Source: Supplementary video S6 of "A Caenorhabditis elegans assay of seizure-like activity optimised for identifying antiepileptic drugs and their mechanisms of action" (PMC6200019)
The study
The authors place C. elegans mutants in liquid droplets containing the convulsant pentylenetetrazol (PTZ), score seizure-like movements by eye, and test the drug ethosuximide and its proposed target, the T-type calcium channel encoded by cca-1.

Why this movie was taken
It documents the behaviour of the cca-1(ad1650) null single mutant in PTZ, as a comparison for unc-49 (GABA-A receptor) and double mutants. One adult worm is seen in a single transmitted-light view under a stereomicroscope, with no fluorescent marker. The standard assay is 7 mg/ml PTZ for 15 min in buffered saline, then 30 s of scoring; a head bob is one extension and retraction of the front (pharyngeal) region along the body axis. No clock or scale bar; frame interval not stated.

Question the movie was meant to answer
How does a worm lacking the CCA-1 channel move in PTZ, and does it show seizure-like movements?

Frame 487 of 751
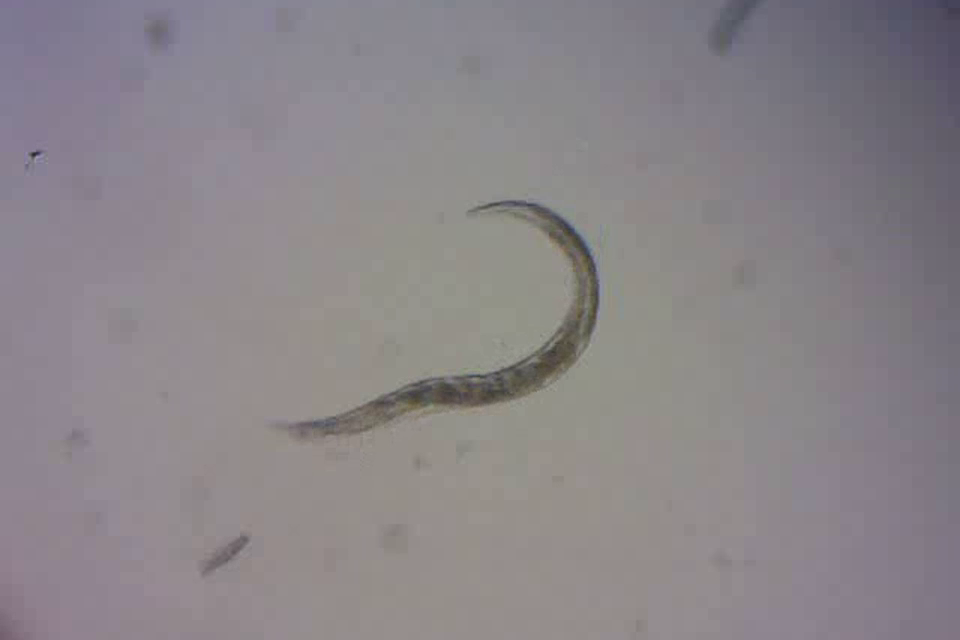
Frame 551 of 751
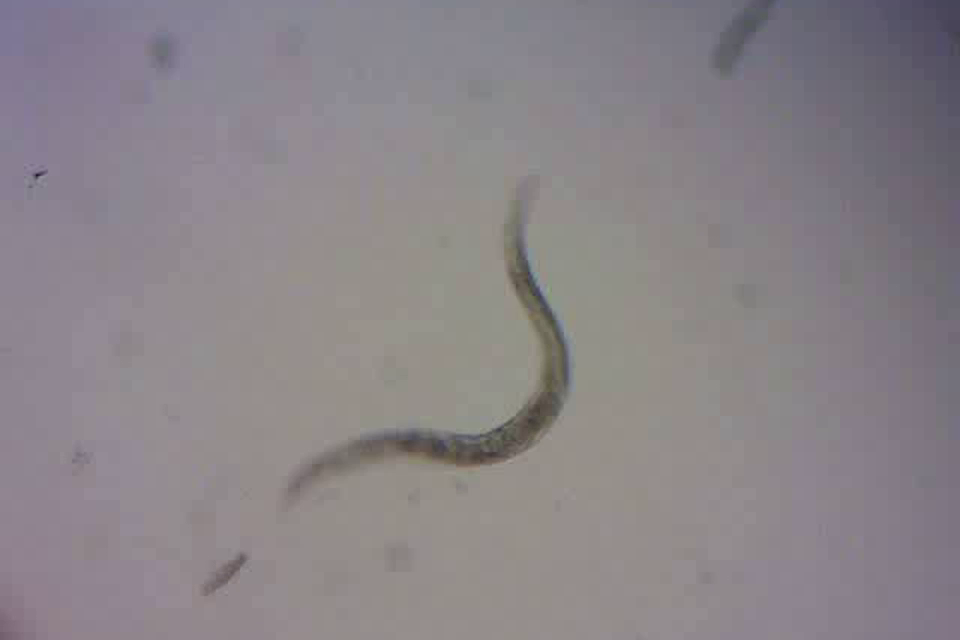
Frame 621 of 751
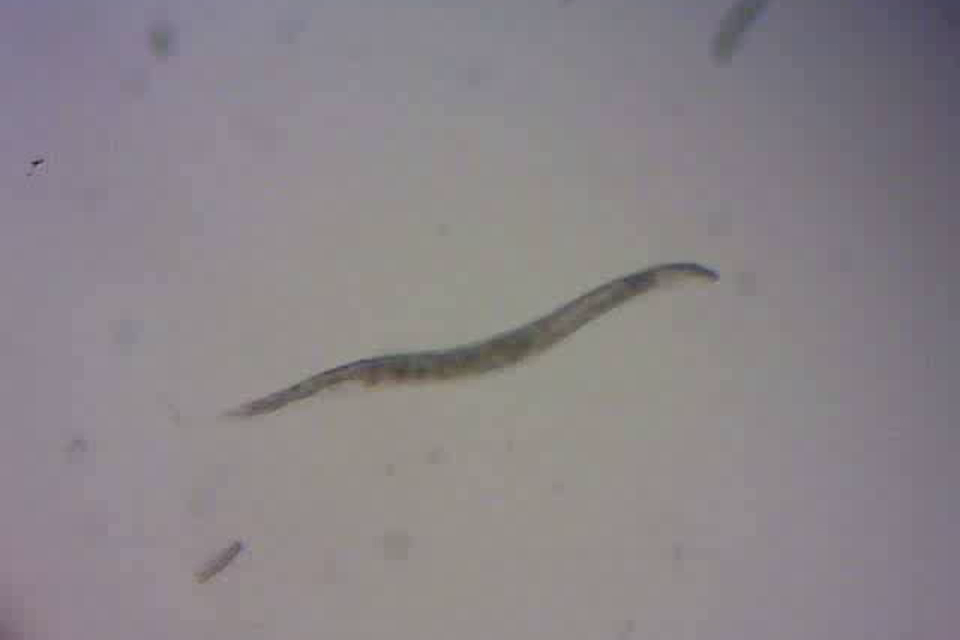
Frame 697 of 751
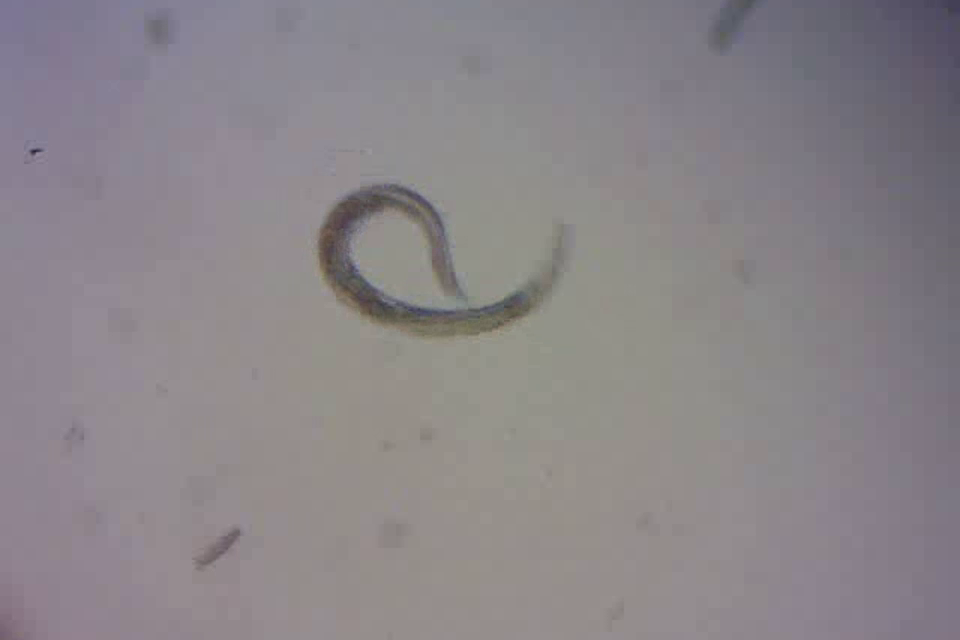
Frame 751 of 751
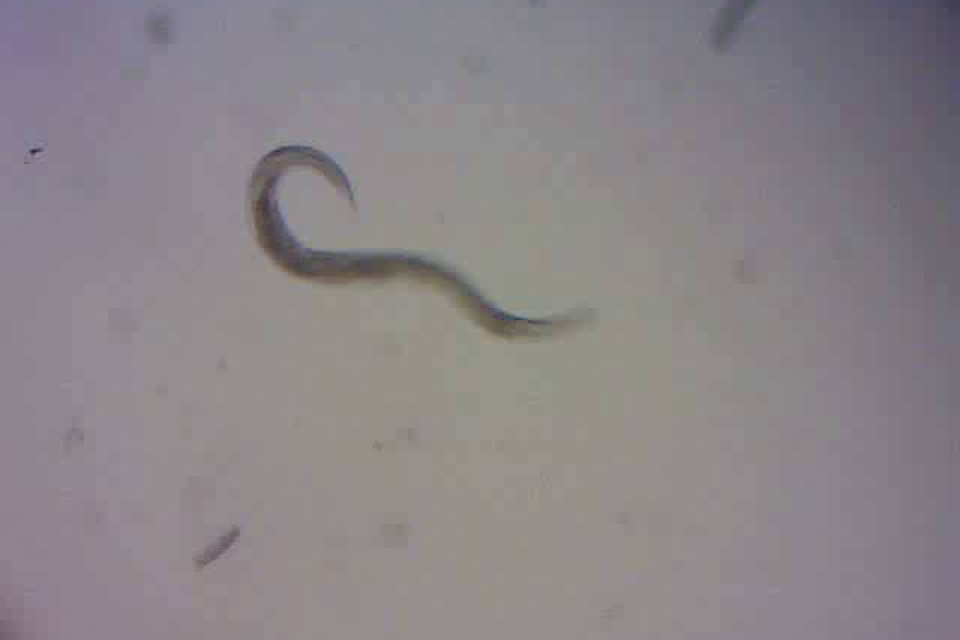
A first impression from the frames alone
The worm backs up without shrinking, which suggests GABA relaxation of body muscle still works. Seen: when waves start to run from tail to head, one side curls deeply while the other lengthens, the deep tail bend changes side between frames 697, 729 and 751, and the traced body at 686 looks about as long as when nearly straight at 621. Known: C. elegans lacking GABA transmission, including unc-49 mutants, typically shorten because dorsal and ventral muscle contract together, most obviously when backing up. Inference: if PTZ is present it has not abolished UNC-49-like inhibition here. This also weighs mildly against the movie being the unc-49; cca-1 double mutant (the S7 alternative), so one unplanned reversal may be an internal test of genotype and drug strength. The earlier notes do not use it this way.

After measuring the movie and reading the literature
Worm swims backward at full body length
At the end of the film one worm switches to backward swimming and curls its tail deeply to each side with no lasting loss of length, but worms lacking this GABA receptor are also known to swim backward when undisturbed, so this does not by itself show that GABA relaxation of muscle is working.

The decisive tests cannot be run on these files. None of the five other movies opened shows a reversal, so there is no unc-49 or wild-type reversal to compare, and nothing in the film confirms that PTZ is present. What follows concerns one reversal by one worm, about one and a half cycles long.

At about frame 675 the worm stops swimming forward and backs up. Until then bends start at the head and run tailward, and between 320 and 620 the rear half keeps one shallow, nearly fixed bend. Afterwards bends run from the tail forward, the body steps tailward by about 88 px (about a sixth of its length), and the rear curls about four times more sharply, changing side twice. Similarly deep but static rear bends occur at 39-105, so the change of side and direction is the distinctive part.

There is no sustained shrinkage. In the 26 of 39 kept frames where the body does not loop, median length is 1.001 times the forward value (95% 0.971-1.013) and the mid-body is slightly narrower. Three results go the other way: the first 19 frames are 1.7% shorter, one frame is 7.6% shorter, and length and width vary oppositely (-0.42, p=0.03). The other 13 frames are looped and unmeasured. A brief or slight contraction remains possible.

The first reader's observation therefore stands, but its inference is weak. Shrinking is classically a response to touch, and the source paper uses it that way, as does a later study. Deng and colleagues showed that unc-49 knock-outs swim backward unprompted, slower and with smaller bends, and that harsh touch to head or tail briefly shortens wild type as well as mutants. No stimulus is visible here. An unshortened, unprompted reversal is thus possible with or without GABA inhibition. Deep bends to both sides fit intact inhibition somewhat better; that is the most this movie adds.

As a check on genotype, file order does more than the reversal: mmc7 is the only file missing from the offered list, which makes this S6. The posture evidence is mixed, since the held rear at 320-620 resembles the held rear of the worm in mmc8.

I conclude that the event is real and most likely an ordinary spontaneous backward swim by a cca-1 worm with its GABA receptor gene intact (about 75%), a conclusion drawn from identity rather than from the reversal. Cause, drug strength and GABA function remain untested. Filming spontaneous and touched reversals of wild type, cca-1, unc-49 and double mutants, with and without PTZ, would decide it.

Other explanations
Rivals 2 and 3 are compatible with the best explanation, so figures do not add to 100%.
1) unc-49;cca-1 double mutant reversing unprompted (about 10%). For: GABA mutants reverse in liquid; at 320-620 the main worm's rear holds a nearly fixed bend, as the mmc8 worm's rear does, and a paralysed posterior is the paper's unc-49 PTZ sign. Against: file order; the rear later bends strongly both ways. I did not count head bobs.
2) PTZ absent or ineffective in the droplet (about 20%). No clock, label or wash is visible, so nothing in the movie tests it.
3) PTZ partly blocks UNC-49 but an unprompted reversal does not need it (about 30%). For: front-biased forward swimming and slow backward undulation without GABA. Against: depth and two-sidedness of rear bends. Untested.
4) A brief or small contraction is present but missed (about 25%). For: 13 of 39 kept frames are looped; 675-719 is 1.7% shorter; length-width correlation -0.42. Against: median width is lower, not higher.
5) Head and tail swapped (about 3%). The clear pharyngeal end was followed by eye from 665 to 727.

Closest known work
PMC7986531 (Deng et al. 2021, opened): nearest. Same: body length on harsh touch, and unprompted forward and backward crawling and swimming, in wild type and unc-49. Differs: no PTZ, no cca-1, many animals. Result: GABA knock-outs swim backward unprompted, slower and with smaller amplitude; shrinking follows harsh touch in both genotypes and both directions, with occasional spontaneous shrinking in mutants. What is left as new is only the setting: one cca-1 animal, said to be in PTZ.
PMC11296113 (Gadhia et al. 2024, opened in passages): unc-49 alleles scored for shrinking after a head tap, thrashing and PTZ head bobs. Same idea of shrinking as a read-out of UNC-49; touch-evoked, no cca-1.
PMC6200019 (source, opened): shrinking on touch used for strain selection.
PMC5780044 (abstract only): A-class motor neurons can drive backward locomotion as intrinsic oscillators.

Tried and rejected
Changed on re-check: the claim that the reversal lacks the opposed length-width pattern of mmc6 and mmc8 is withdrawn, because the main reversal has it too in weak form (-0.42). The width contrast with mmc8 is no longer used as genotype evidence.
Rejected: shortening at 591-652 and 141-190 as contraction; in 591-652 the front is seen end-on, and 141-190 is assumed similar (inference). The reversal lag fit is discarded. First-pass tracing lost frames 281-361 to the dark corner and was redone. A check stopped after mmc5, a check failed on a code error, a check gave no tracing. Folder other2, not opened by me, is not used. Length scatter in mmc5 (5-95% 444-518 px) is attributed to blurred thin ends, not proved. In mmc6 and mmc8 length and whole-body width vary oppositely (-0.75, -0.86); this shows the trace responds, but bending or rolling may contribute.

